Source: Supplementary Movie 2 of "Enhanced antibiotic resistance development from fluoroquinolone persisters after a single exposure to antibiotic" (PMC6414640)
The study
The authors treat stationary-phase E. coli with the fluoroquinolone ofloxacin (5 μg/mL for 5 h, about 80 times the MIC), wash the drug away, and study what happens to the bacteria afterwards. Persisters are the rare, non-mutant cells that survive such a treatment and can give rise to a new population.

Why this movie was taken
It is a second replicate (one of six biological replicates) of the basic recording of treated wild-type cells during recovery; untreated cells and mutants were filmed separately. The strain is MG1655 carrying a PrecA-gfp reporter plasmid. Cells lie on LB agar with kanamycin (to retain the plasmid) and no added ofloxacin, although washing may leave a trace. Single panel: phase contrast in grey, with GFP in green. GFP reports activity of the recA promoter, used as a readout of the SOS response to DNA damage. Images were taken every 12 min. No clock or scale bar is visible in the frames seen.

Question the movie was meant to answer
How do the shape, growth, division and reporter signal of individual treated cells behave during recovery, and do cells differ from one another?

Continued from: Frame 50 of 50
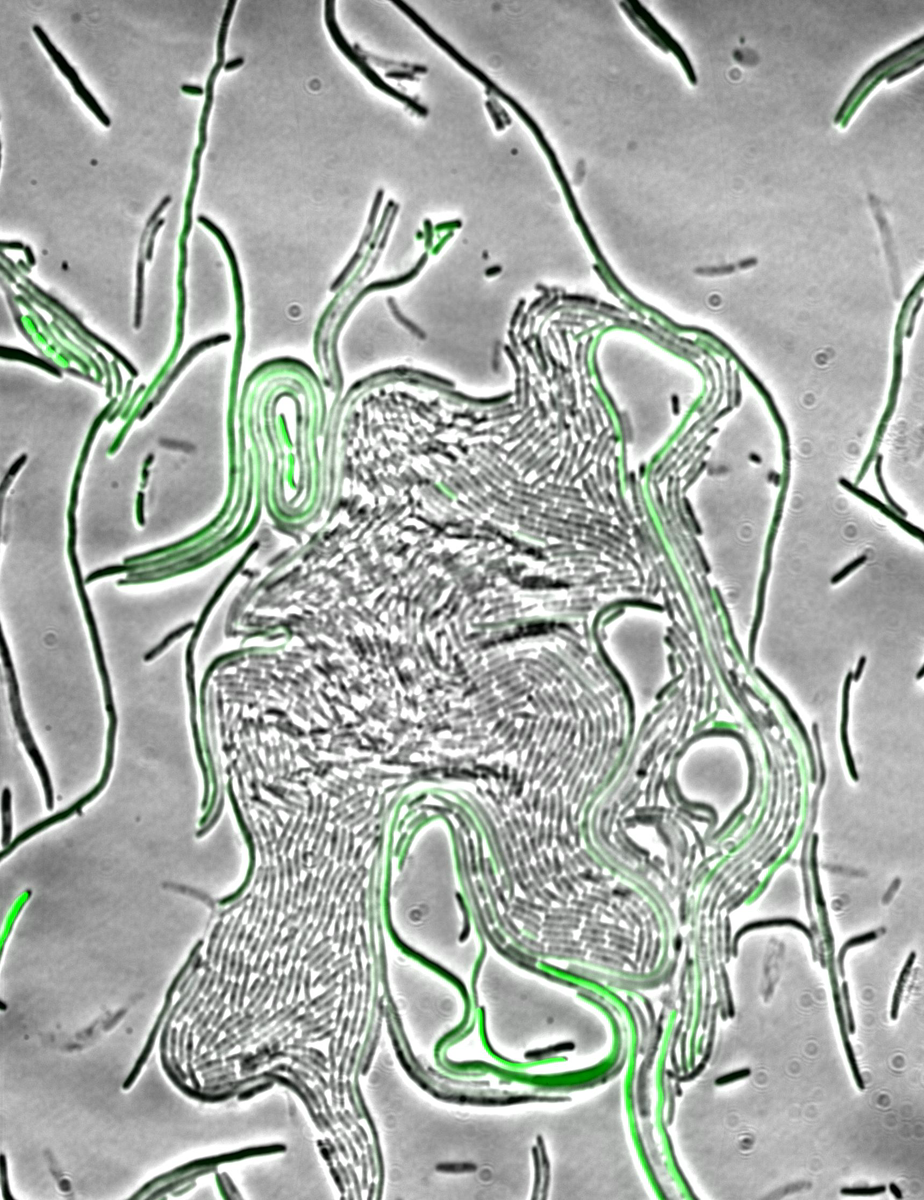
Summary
Ofloxacin traps topoisomerases on cut DNA, but the outcome is decided when growth resumes. At the start, cells are short, mostly intact and mostly dim. From about 0.8 h many elongate, and by 1.4 h PrecA-gfp rises in many of them, consistent with SOS induction as resumed metabolism, transcription and replication expose breaks. Growth then runs without division, probably through SulA blocking FtsZ, though unsegregated DNA could contribute. Between 2.4 and 4.6 h, roughly thirty elongated cells lyse abruptly and at separate times, while others stall or keep filamenting. The main lineage comes from one dim rod that took about 2.5 h to double, then doubled about every 50 minutes with modest, level PrecA-gfp. Its tip first divides at about 6.0 h, and by 6.6 h it is producing short, dim cells, as expected if SOS has ended and growth dilutes stable GFP. They expand into a large patch, folding neighbouring filaments and probably starting a second layer by 9.8 h. A brighter filament cuts off tip pieces from about 6.2 h, and other reporting filaments divide from about 7.6 to 8.2 h, while many short cells never visibly grow.

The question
The movie answers this clearly for shape, growth and division, and partly for SOS. Treated cells differ strongly: some stay short (frames 1 to 50), many filament (8 to 18), many lyse (14 to 24, sporadically to 44), some stall, and few divide productively (31 to 50). The founder was neither early-growing nor bright. The reporter rises in many filaments and is low in most progeny of the main lineage, but bright and dim cells both lyse, and some bright filaments divide, so signal alone does not predict fate. Stable GFP hides when SOS ends, and the brightest cells are clipped in the display. DNA repair, SulA and FtsZ are not seen. In the paper's separate untreated control, cells already divide into short rods within about 1.2 to 1.8 h, which supports a real division block here.

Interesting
First, two cells inside the recovered lineage are brighter than their relatives, and one brightens early on (frames 44 to 50). Renewed SOS from residual damage could explain this, as could uneven GFP inheritance. Confidence is low to moderate; an unstable GFP with a constitutive second reporter would separate them.

Second, pale gaps open in intact filaments and later close, leaving them continuous (frames 26 to 32, 36 to 39, 44 to 49), sometimes in several cells at once. Reversible retraction of cytoplasm from the wall is likely, and could be mistaken for division. I am confident of the reversal, less of the cause; a membrane dye and an osmotic shift would test it. True divisions instead leave pieces that move apart, as at one bright filament tip (frames 32 to 39).

Third, lysis is abrupt, scattered and falls mainly on cells that regrew, though a few short cells lyse late, so regrowth may convert damage into death. In the paper's treated recA and lexA3 mutant movies cells also lyse, so an intact SOS response is not required. The timing is well supported, the cause unknown. Delaying nutrients, or imaging nucleoids and envelope integrity, would test whether growth drives lysis.

